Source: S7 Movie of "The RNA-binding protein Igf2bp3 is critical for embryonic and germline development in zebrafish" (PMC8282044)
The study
The authors generate and analyse zebrafish igf2bp3 mutants to ask what this protein does in the early embryo and in the germline. Primordial germ cells (PGCs) are the precursors of the germline and migrate to the gonadal ridges.

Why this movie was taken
It is part of live imaging that follows individual PGCs in mutants. The embryo is maternal-zygotic igf2bp3 la659Tg (retroviral insertion in intron 1), at about tailbud stage (10 hpf) according to the text. PGCs are labelled with GFP from a GFP-nos1 3'UTR reporter, shown as white on black. Single panel, no wild-type control. The dashed red line at left, labelled "Midline", marks the embryonic midline; the red arrow marks one PGC chosen by the authors. Spinning disk confocal; the methods for migrating PGCs give a 20X objective, maximum projections of z-stacks with 1 µm steps, one stack per minute for 60 min, matching the 60 frames. No clock or scale bar visible.

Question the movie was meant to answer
How do individual PGCs in this mutant embryo behave over time, in position, shape and fate?

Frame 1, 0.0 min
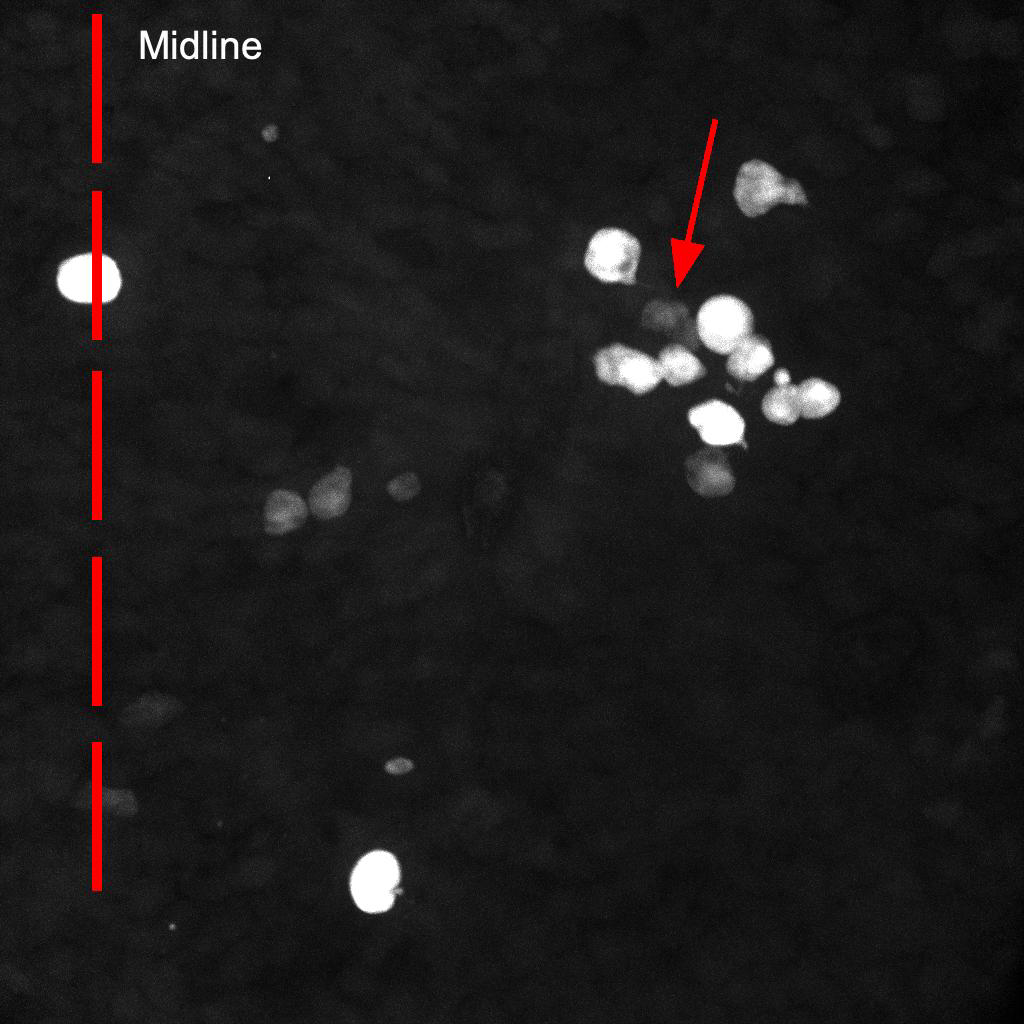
The germline of this embryo is a small set of migrating primordial germ cells (PGCs), founded by cells that inherit maternal germ plasm. In wild-type zebrafish, PGCs move individually through somatic tissue by blebbing, guided by Cxcl12a acting on Cxcr4b (PMC8260996), and gather in bilateral clusters before reaching the gonadal ridges. The GFP reporter marks them because its nos1 3'UTR is stabilised in PGCs, where Dnd counters miR-430, and degraded in the soma. Igf2bp3 binds RNA, and members of this family often stabilise transcripts, so losing the maternal and zygotic supply could weaken germ plasm RNAs and, with them, PGC migration, identity or survival.

At the start, roughly ten PGCs form a loose group on one side of the midline, so many have already converged, but one bright cell lies on the midline and another sits far from the group. Between the group and the midline lie two dim bodies, somewhat smaller than the bright PGCs, and a third of about a quarter of their area; they could be dim PGCs or remains of one that broke up earlier. The cells are in mixed states: several are rounded, while one at the group's edge extends a tapering protrusion away from the midline, suggesting motility. The arrowed cell is also among the dimmest. It may hold less reporter or be losing germline character, though depth or unequal inheritance could also explain this. A single frame cannot reveal its fate, and without a wild-type control, stragglers cannot be blamed on the mutation.

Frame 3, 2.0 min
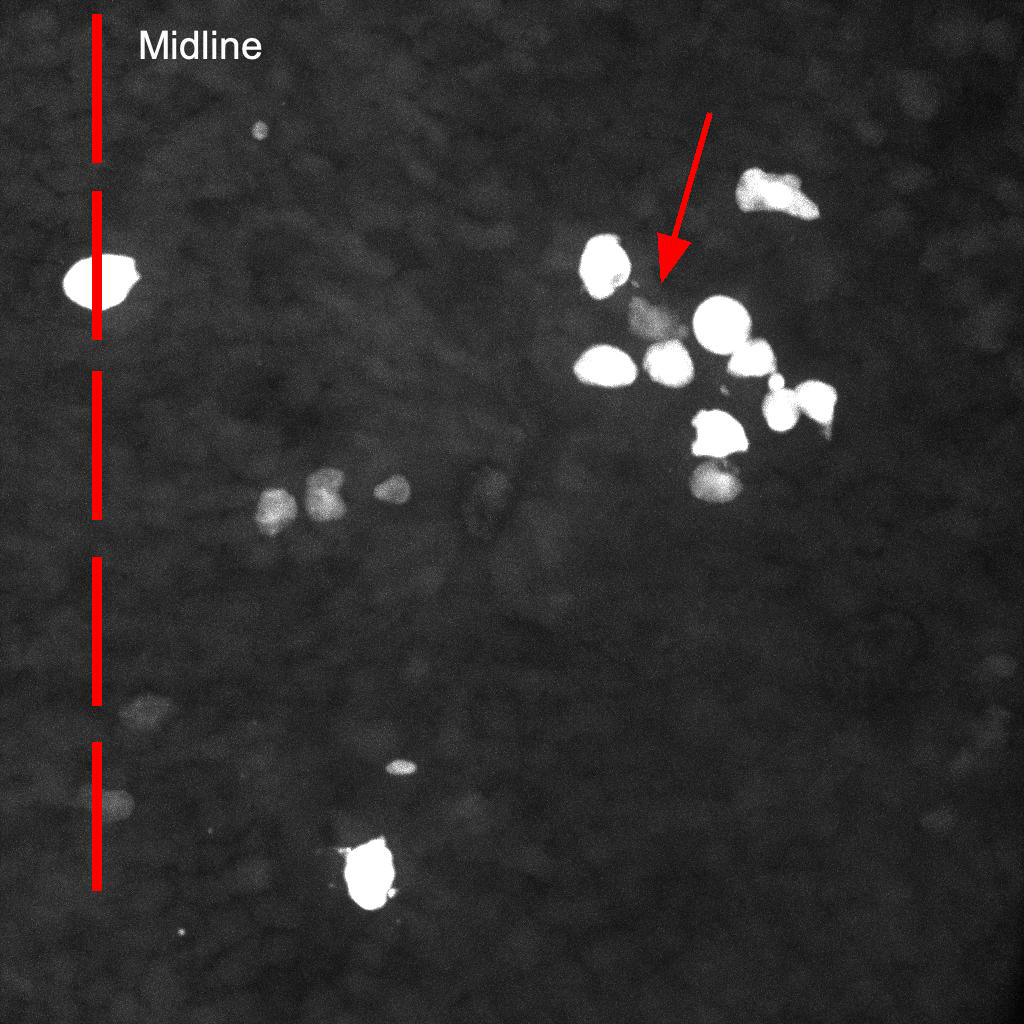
The mutant PGCs can still reshape their surface within a minute, so loss of Igf2bp3 has not abolished protrusive activity here. The cell at the group's outer edge lengthens and keeps its taper pointing away from the midline, while the midline cell develops a blunt bulge toward the group. The distant bright cell roughens from a smooth oval and puts out short, thin extensions. Rounded bulges fit blebbing, in which actomyosin pressure drives cytoplasm past weak cortex, but membrane and actin are not labelled.

The arrowed cell stretches into a lobed shape, then compacts slightly nearer the midline, leaving a small lobe beside its spherical neighbour. That neighbour barely changes, so motile states still differ. Another group member shifts about a third of its length toward the midline and separates from the cell beside it. GFP rises in PGCs and background together, so this probably reflects imaging rather than new reporter. The arrowed cell remains dim but intact.

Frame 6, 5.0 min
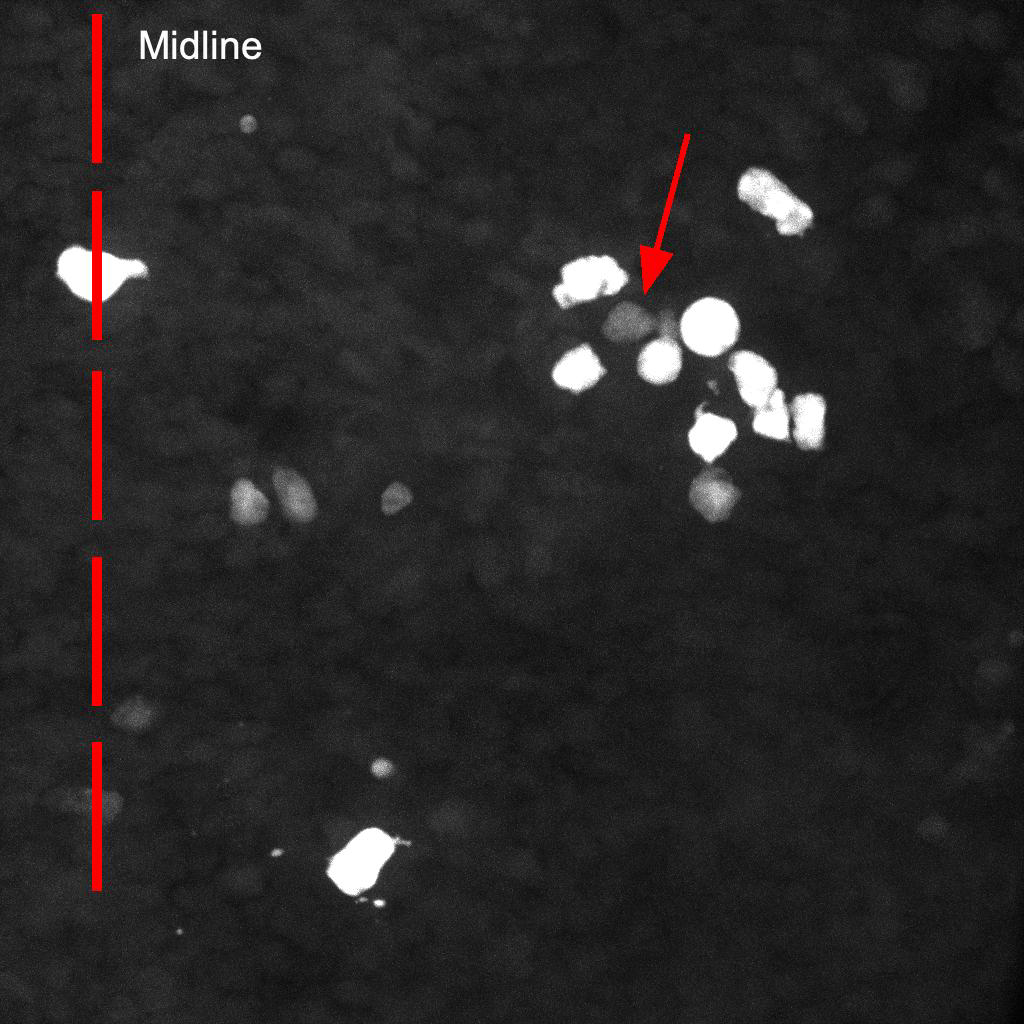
The arrowed PGC stretches and compacts strongly, then loses a first small piece. It elongates away from its midline-side edge at 3 min and spreads toward the midline at 4 min as one connected body. By 5 min its bulk has rounded up on the midline side, while a small dim body lies apart beside the spherical neighbour. Because this body was part of the cell a minute earlier, a tail left behind or pinched-off cytoplasm fits better than a second cell, though a bridge too thin to see could still join them. Its dim GFP therefore does not mean inactivity, but this activity may be failing migration as easily as normal migration.

Part of the advance is passive: even small debris and the somatic tissue on both sides of the midline shift the same way, through tissue movement or embryo rolling. The sphere moves only about this much, so it is not migrating, while the bulk of the arrowed cell moves further.

A smooth group member develops several rounded lobes on different sides, fitting unpolarised blebbing, whereas the midline cell focuses its bulge into one narrow protrusion toward the group. The distant cell's thin process reaches outward and ends as an isolated speck, probably shed material, though a thin tether could be invisible.

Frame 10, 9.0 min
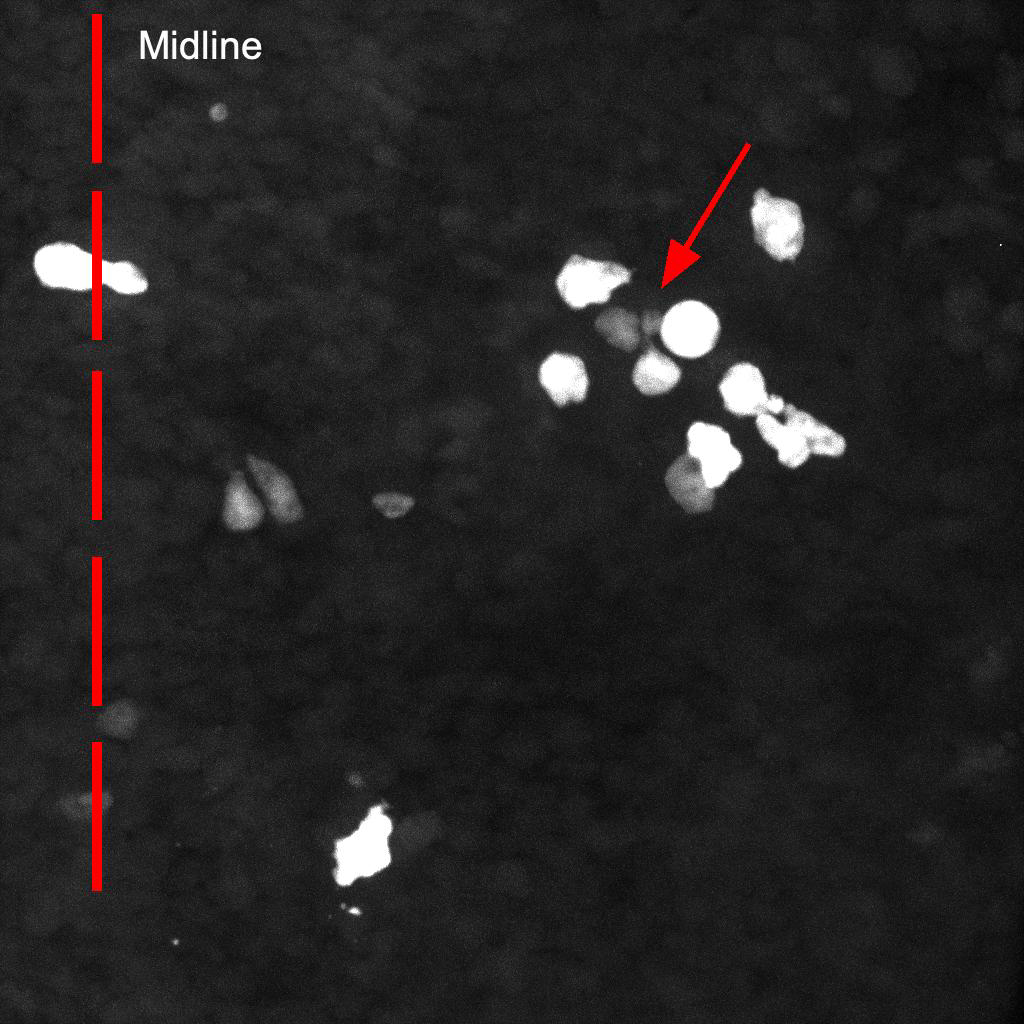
The arrowed PGC makes no further active progress toward the midline. It shifts less than its spherical neighbour and the drifting debris, so relative to those references it is holding position or slipping slightly outward. It stays dim, and its main body is still one piece. The small body that lay apart from it at 5 min persists, becomes rounder and brighter, and travels with the sphere. This weakens the retracting-tail idea and makes cytoplasm pinched off from the arrowed cell more likely; the arrow now points between the two. The PGC just below tapers into a cone touching this body, then mostly rounds up.

Elsewhere, protrusions behave like blebs that fill with cytoplasm. The outermost member of the group's lower row sends a faint tip away from the midline, which brightens and widens over the next three minutes as cell contents probably flow in. The midline cell becomes a dumbbell, its enlarged front holding place against the drift. The distant cell loses its thin processes and forms a broader protrusion. The mutant PGCs can therefore polarise, but in different directions. The smooth sphere stays round and does not migrate.

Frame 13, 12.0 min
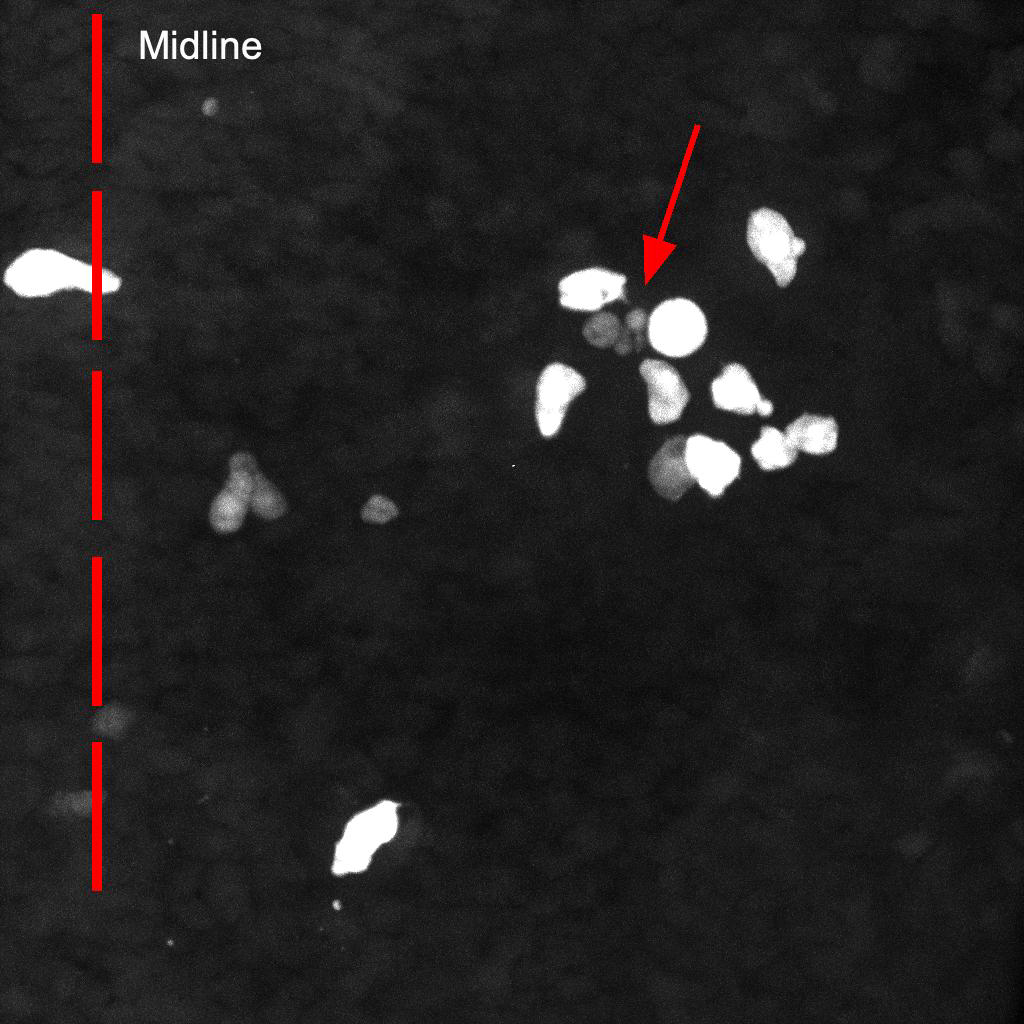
The arrowed PGC is breaking up. Its dim two-lobed body separates a small rounded piece by 11 min, and by 12 min a shrunken, rounder remnant sits among several unequal globules beside the sphere. Several pieces of different size argue against division and fit apoptotic fragmentation, though thin bridges may still join them and no death marker is present. The small body that had already parted from it was probably the first fragment, and the earlier stretching may have been partly the onset of blebbing death.

Neighbouring PGCs remain active, so the loss is not group-wide. Three group members elongate roughly parallel to the midline, and the one below the fragments pulls away from them against the drift. The midline cell reverses: after sending its narrow protrusion toward the group, it now moves its bulk across the midline at about twice the drift, leaving the narrow end as a probable trailing tail. Over the whole 12 min, though, it has gone little farther than the tissue around it, because it first lagged the drift and now catches up. The two dim bodies nearer the midline, apart at the start, come into contact. The sphere stays round, bright and whole.

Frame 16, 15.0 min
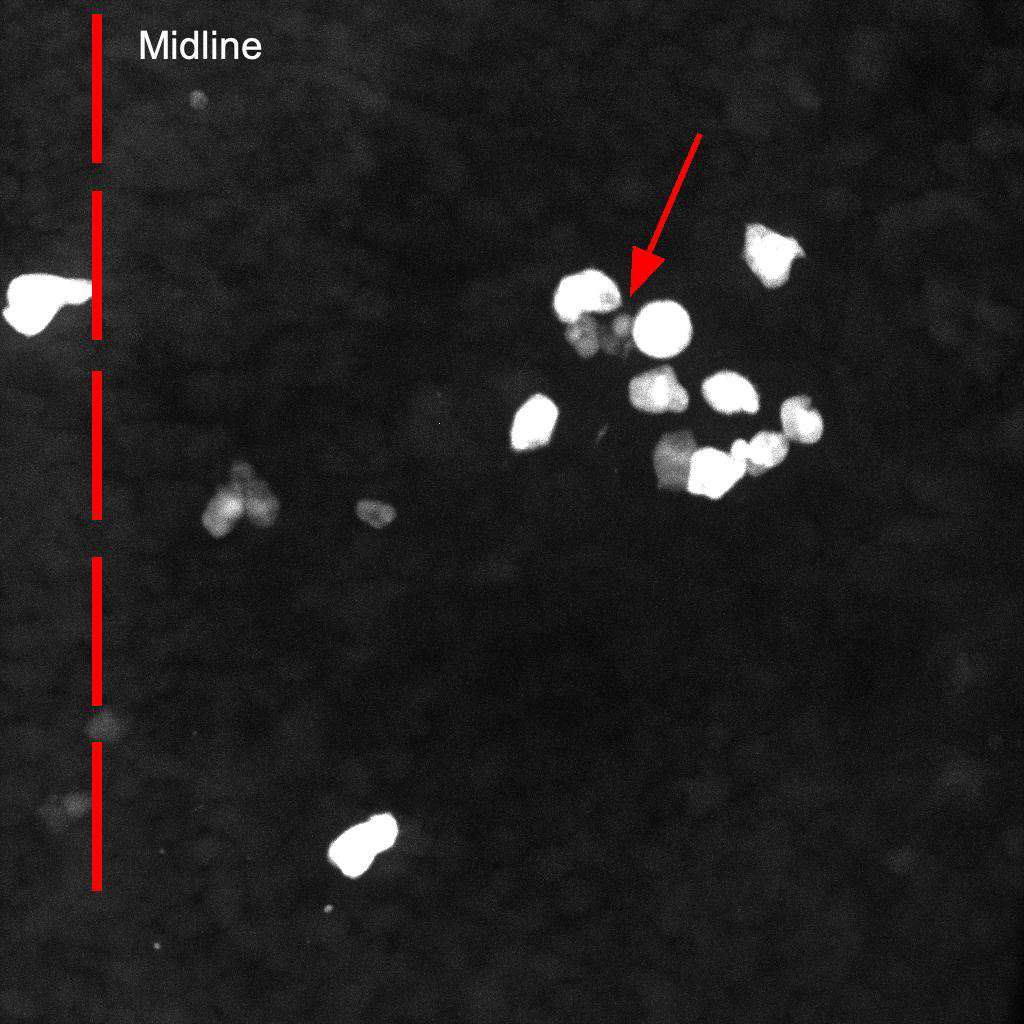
The arrowed PGC stays in pieces and its remnants still deform. Its largest remnant stays round until 14 min, then bulges into about three small lobes by 15 min. The lobes touch, so they could be blebs of one piece as well as a further split. The smaller globules persist beside the rounded sphere. Continued blebbing of a shrunken remnant fits apoptosis. The pieces travel with the tissue drift and neither rejoin nor migrate.

The bright PGC next to the remnant is still dynamic. It pushes a small bulge toward it at 13 min, then arches over it by 15 min. This could be chance blebbing or an attempt to surround debris, but no fragment is seen taken up, and overlap in the projection could exaggerate the contact.

The PGC below the fragments trails a thin process at 13 min, which lies apart from the visible cell body and shortens by 15 min as the cell bulges the opposite way. It could be a shed strand, or a retracting tail whose connection is too thin to see. A neighbour closer to the midline keeps advancing beyond the drift. The midline cell shortens its narrow end, supporting a trailing tail, but its front turns along the midline.

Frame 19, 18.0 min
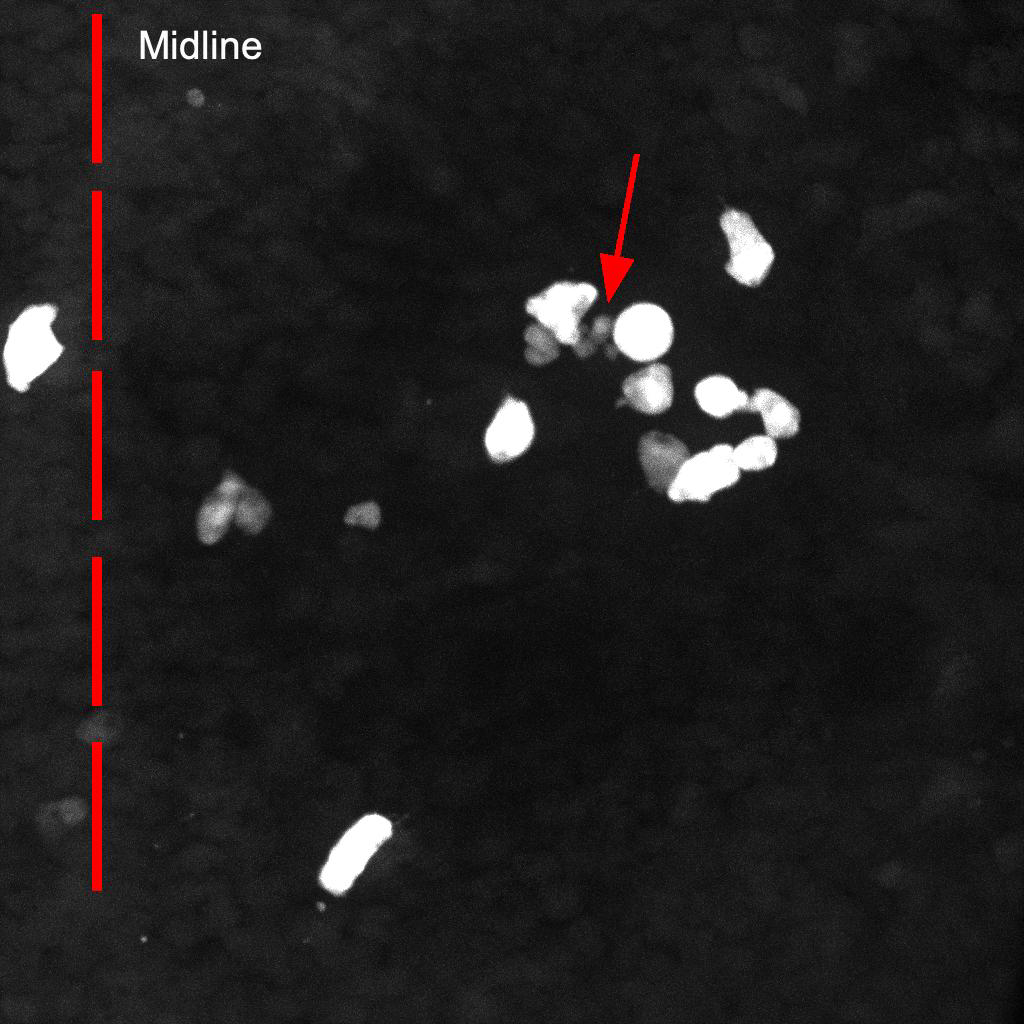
The arrowed PGC stays in pieces, but its breakup has slowed. The dim globules beside the rounded sphere keep separate outlines and simply ride the drift. The larger remnant looks smooth at 17 min and two-lobed again by 18 min, so it is still one connected piece that blebs.

The bright neighbouring PGC remakes its shape: its arch collapses and it drives a wedge between the remnant and the smaller globules. Its bulges repeatedly enter the debris, but no piece is clearly engulfed.

The strand trailing the PGC below moves steadily to that cell, against the tissue drift, and meets its edge by 18 min; a tail retracting on an invisible tether explains this better than shed material.

The midline cell absorbs its narrow tail and advances along the midline rather than farther across it. The distant cell becomes a smooth rod, and the outermost cell fills a new protrusion parallel to the midline, so surviving PGCs still polarise without a shared direction.

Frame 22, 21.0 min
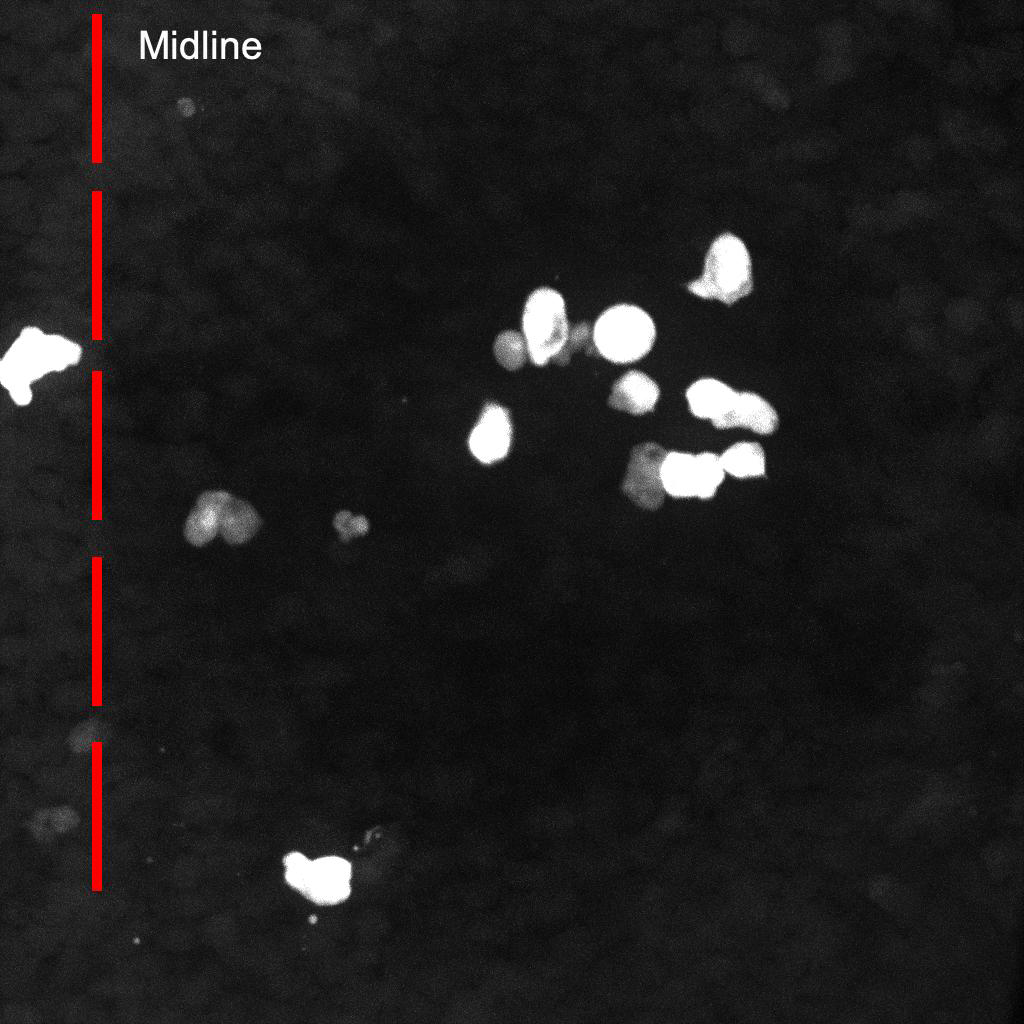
The arrowed PGC persists as residual bodies rather than breaking up further. Its larger remnant rounds from two lobes into one smooth body by 19 min and is round again at 21 min, confirming that those lobes were connected. The globules beside the rounded sphere remain.

The bright neighbouring PGC may now be enclosing debris: from 19 min a dim pocket appears on its globule-facing side, with a bright rim by 20–21 min. An engulfed fragment or a curled lobe would both fit; the projection cannot separate them.

Other PGCs still migrate and repolarise. The distant cell moves toward the midline at about three times the drift, contracting from a rod into a lobed body and leaving thin strands at its former rear, probably retraction remnants. The cell that crossed the midline sends a broad protrusion back toward it, so crossing was not a commitment. The outermost cell retracts its taper and extends one toward the group, its direction changing within minutes. The PGC below the fragments has absorbed its strand, supporting tail retraction.

